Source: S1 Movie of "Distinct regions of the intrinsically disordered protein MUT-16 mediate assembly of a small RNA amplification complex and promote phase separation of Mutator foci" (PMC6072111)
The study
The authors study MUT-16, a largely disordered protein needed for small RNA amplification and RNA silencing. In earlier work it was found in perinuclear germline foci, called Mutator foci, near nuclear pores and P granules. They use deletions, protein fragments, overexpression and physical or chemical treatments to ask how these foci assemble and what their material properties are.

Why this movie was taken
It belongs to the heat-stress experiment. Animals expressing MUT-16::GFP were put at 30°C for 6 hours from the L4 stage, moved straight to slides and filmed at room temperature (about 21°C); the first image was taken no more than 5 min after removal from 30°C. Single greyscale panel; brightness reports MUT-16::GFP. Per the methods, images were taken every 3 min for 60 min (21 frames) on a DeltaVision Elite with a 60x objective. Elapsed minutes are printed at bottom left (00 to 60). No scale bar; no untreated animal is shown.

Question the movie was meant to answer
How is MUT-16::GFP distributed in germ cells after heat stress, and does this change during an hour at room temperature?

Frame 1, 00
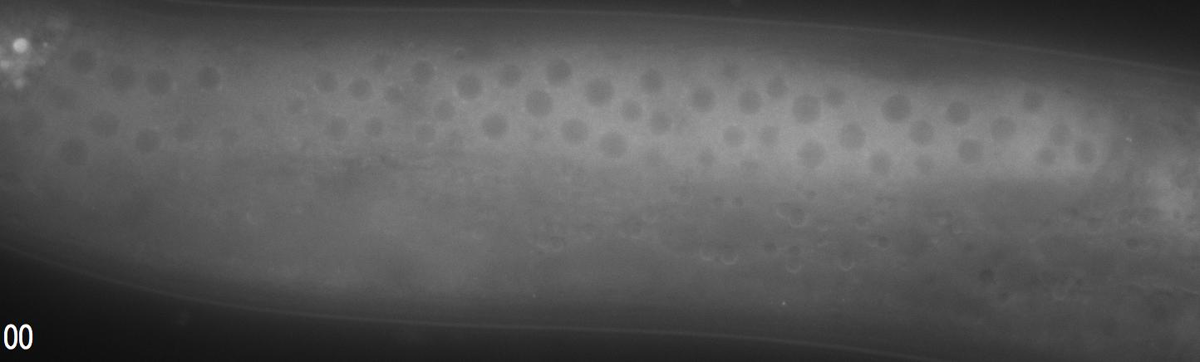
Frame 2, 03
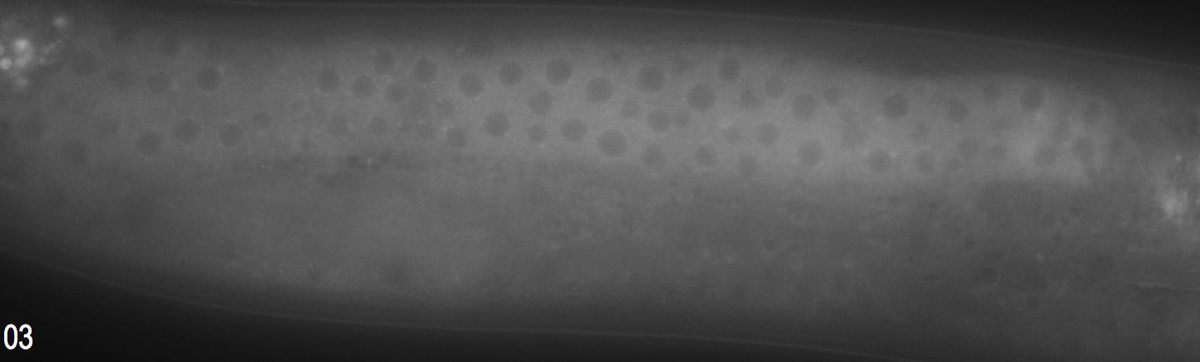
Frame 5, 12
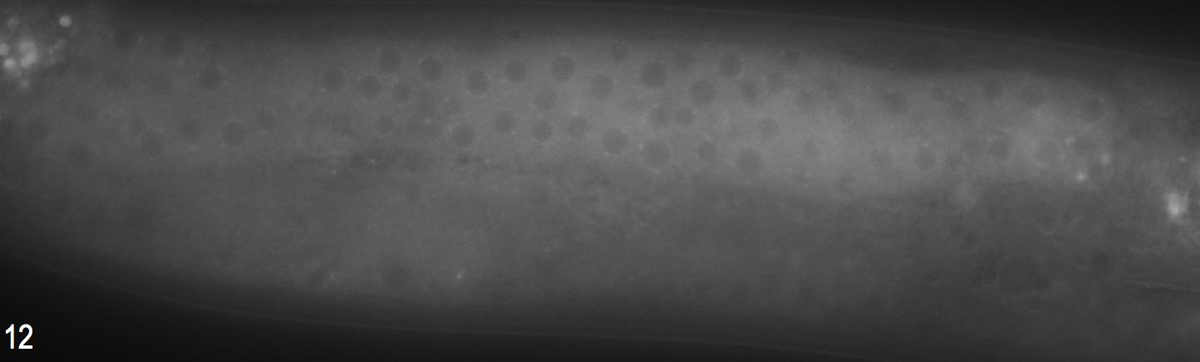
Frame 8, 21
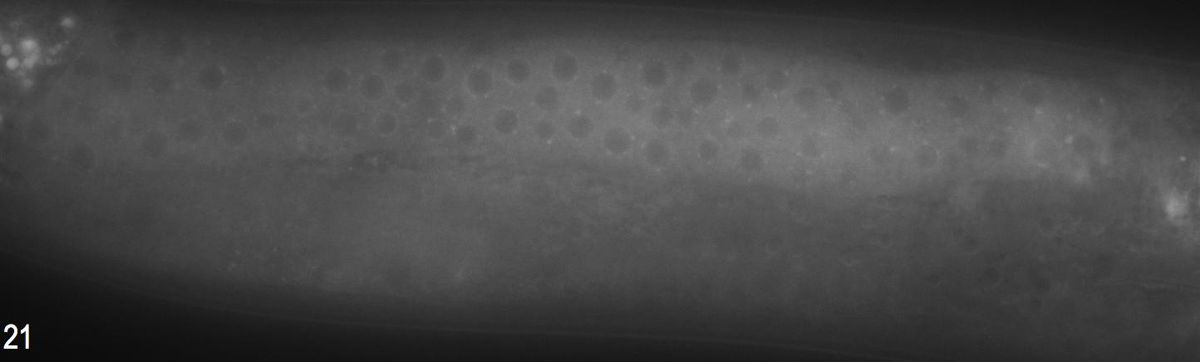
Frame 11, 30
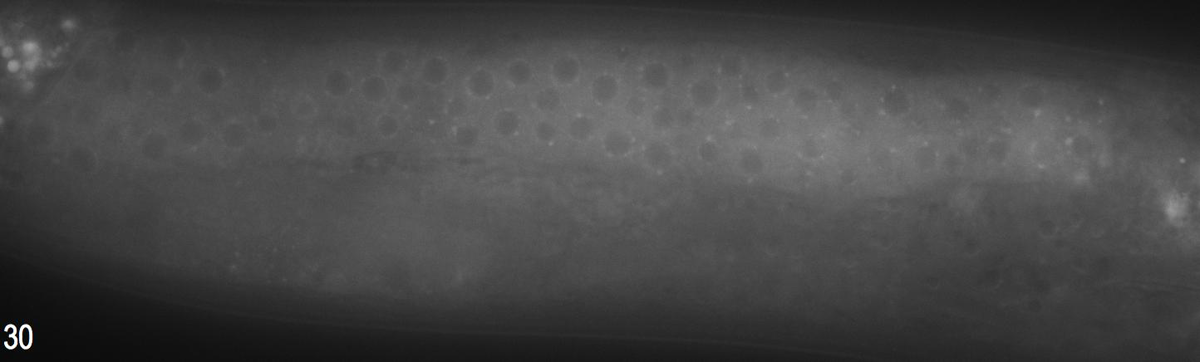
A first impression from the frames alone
Refilling of foci lags far behind cooling of the animal. The frames show almost no foci at 00-03 and slow accumulation over tens of minutes. From established physics, an animal this thin should reach slide temperature within about a minute. A simple temperature-driven phase change at ready-made sites would be expected to respond faster. Inference: a slow step, such as rebuilding the perinuclear scaffold or P granules, refolding or chaperone release of partners, or loss of a heat-induced modification, probably sets the pace.

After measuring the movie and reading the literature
Silencing foci return slowly after heat ends
In one filmed worm, small RNA-silencing foci lost during six hours of heat came back one by one, half of them after about half an hour, much slower than the worm should cool; why is untested.

What cannot be claimed comes first: the cause of the slow return is untested. There is no short-heating control, no logged temperature, and one filmed animal.

Germ cells gather MUT-16, scaffold of small RNA amplification, in foci outside their nuclei. Six hours at 30°C removes them. The reader saw them return over tens of minutes, though a worm should cool in about a minute, and inferred a slow biological step.

The slow return is real. Bright foci number 2 in frame 1, 66 at 30 min and 133 at 60 min; the inverted-image control never exceeds 5. Only 5 of 133 foci reach half brightness by 6 min and 20 by 15 min; the median is 33 min. It is a slow rate and not a resolved delay. Settling and focus change spoil the first 18 min, but focus is then nearly steady while foci increase fourfold.

Two measurements narrow the reader's picture and my first reading. Foci chosen early nearly level off after 42 min, with 132 of 234 still rising, whereas 232 of 290 late-chosen foci still rise. And half-times are spread twice as widely as one shared curve with noise would give (12.7 against 6.3 min), although out-of-plane motion may add to this. Foci therefore seem to start one by one; a single germline-wide state relaxing smoothly does not explain it well.

The paper already shows the slow time course in Fig 7B and S6 Fig and reads it as temperature-dependent phase separation. It plots no curve and, in the passages read, makes no comparison with cooling or exchange. Its own data supply one: unheated foci exchange with a 7.2 s half-time (n = 5), and the S2 focus refills within about 100 s. In S6, about 4 of 10 animals at 45-60 min still show few foci by my eye, although unheated variation is not shown.

I favour an after-effect of heat that clears at different times at different sites (about 50%). Slow nucleation or growth at sites, with no memory of heat, is close behind (35%) and fits the stagger as well or better. Slow cooling, focus and mounting stress are minor. Of the named mechanisms none is tested; P-granule rebuilding is least attractive, since perinuclear PGL-1 resisted 34°C for 40 min. TIAR-1 granules that take about four hours to clear are a precedent for germline condensates outlasting heat.

What is left as new is small: a per-focus rate, the stagger, and the mismatch with exchange and cooling. A heating-duration series would decide.

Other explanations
1. Slow intrinsic nucleation, growth or maturation at sites, no heat memory (35%). For: staggered timing, SD 12.7 versus 6.3 min; early sites level while others start; FRAP tests exchange at an existing focus, not nucleation; the paper's mean recovery is only about 35%. Against: the single focus in S2 returns from 8 to 110 of about 133 units by the end (about 80% by my peak measure), so a large immobile pool is not seen in that focus; purified MUT-16 fragments form liquid droplets, but after a 60 min cleavage step, so speed is unknown. The refuting test (seconds of heating) has not been done.
2. Slow cooling of slide or stage (7%). For: temperature not logged; S6 plates may cool in 10-20 min (inference). Against: movie animals went straight to slides; S6 differences persist at 45-60 min.
3. Focus or settling as the main cause (5%; a real contributor in frames 1-7). It could also add to the stagger. Against: near-steady focus after f7 while foci rise fourfold.
4. Mounting or imaging stress (3%). Against: in PMC9434235 it disperses germ granule proteins in oocytes; S6 animals recovered on plates.
5. P-granule rebuilding (sub-case of best, disfavoured): distal perinuclear PGL-1 did not visibly disperse after 40 min at 34°C; 6 h at 30°C untested.

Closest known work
Nearest: PMC6072111 (opened; source), same experiment and slow time course. Left as new: per-focus rate, staggered timing, and the mismatch with cooling and FRAP.
PMC8463931 (opened): oocyte PGL-1 granules dispersed at 34°C for 40 min, many present after 8-15 min at room temperature; distal perinuclear PGL-1 not dispersed. Different protein, shorter heat, faster return.
PMC12709416 (passages): calls in vivo MUT-16 response consistent with upper-critical-solution behaviour, further work needed; fragment droplets in vitro; no cooling kinetics in passages read.
PMC4825639 (passages): TIAR-1 germline granules after 3 h at 31°C take about 4 h to clear; precedent for a condensate state outlasting heat, opposite direction.
PMC13671640 (passages): MUT-16 marker correlates with GTBP-1 after 37°C for 30 min; a hint only, images not viewed.
PMC9434235 (passages): imaging stress disperses PGL-1 and GLH-1 in oocytes.
PMC7534428, PMC7192617 (keyword reads): no heat-recovery kinetics found. Fritsch 2021 and Putnam 2019 not opened.

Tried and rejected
"Lag": no positive delay fitted; replaced by slow rate. "All foci rise steadily, no plateau": narrowed, since early-chosen sites nearly level. One shared curve for all foci: does not reproduce the spread, lowering my best explanation. Focus as full cause: rejected after frame 7, retained before. Low-threshold counts (2-3%): unused, noise common. Cytoplasm depletion: untestable because of the early whole-field drop. Large immobile pool: my one-focus FRAP measure (about 80%) disagrees with the paper's 35% mean of 5; both reported. First run of the spread test crashed and was repeated. Ten title/abstract searches found no kinetic study of MUT-16 re-formation after heat.

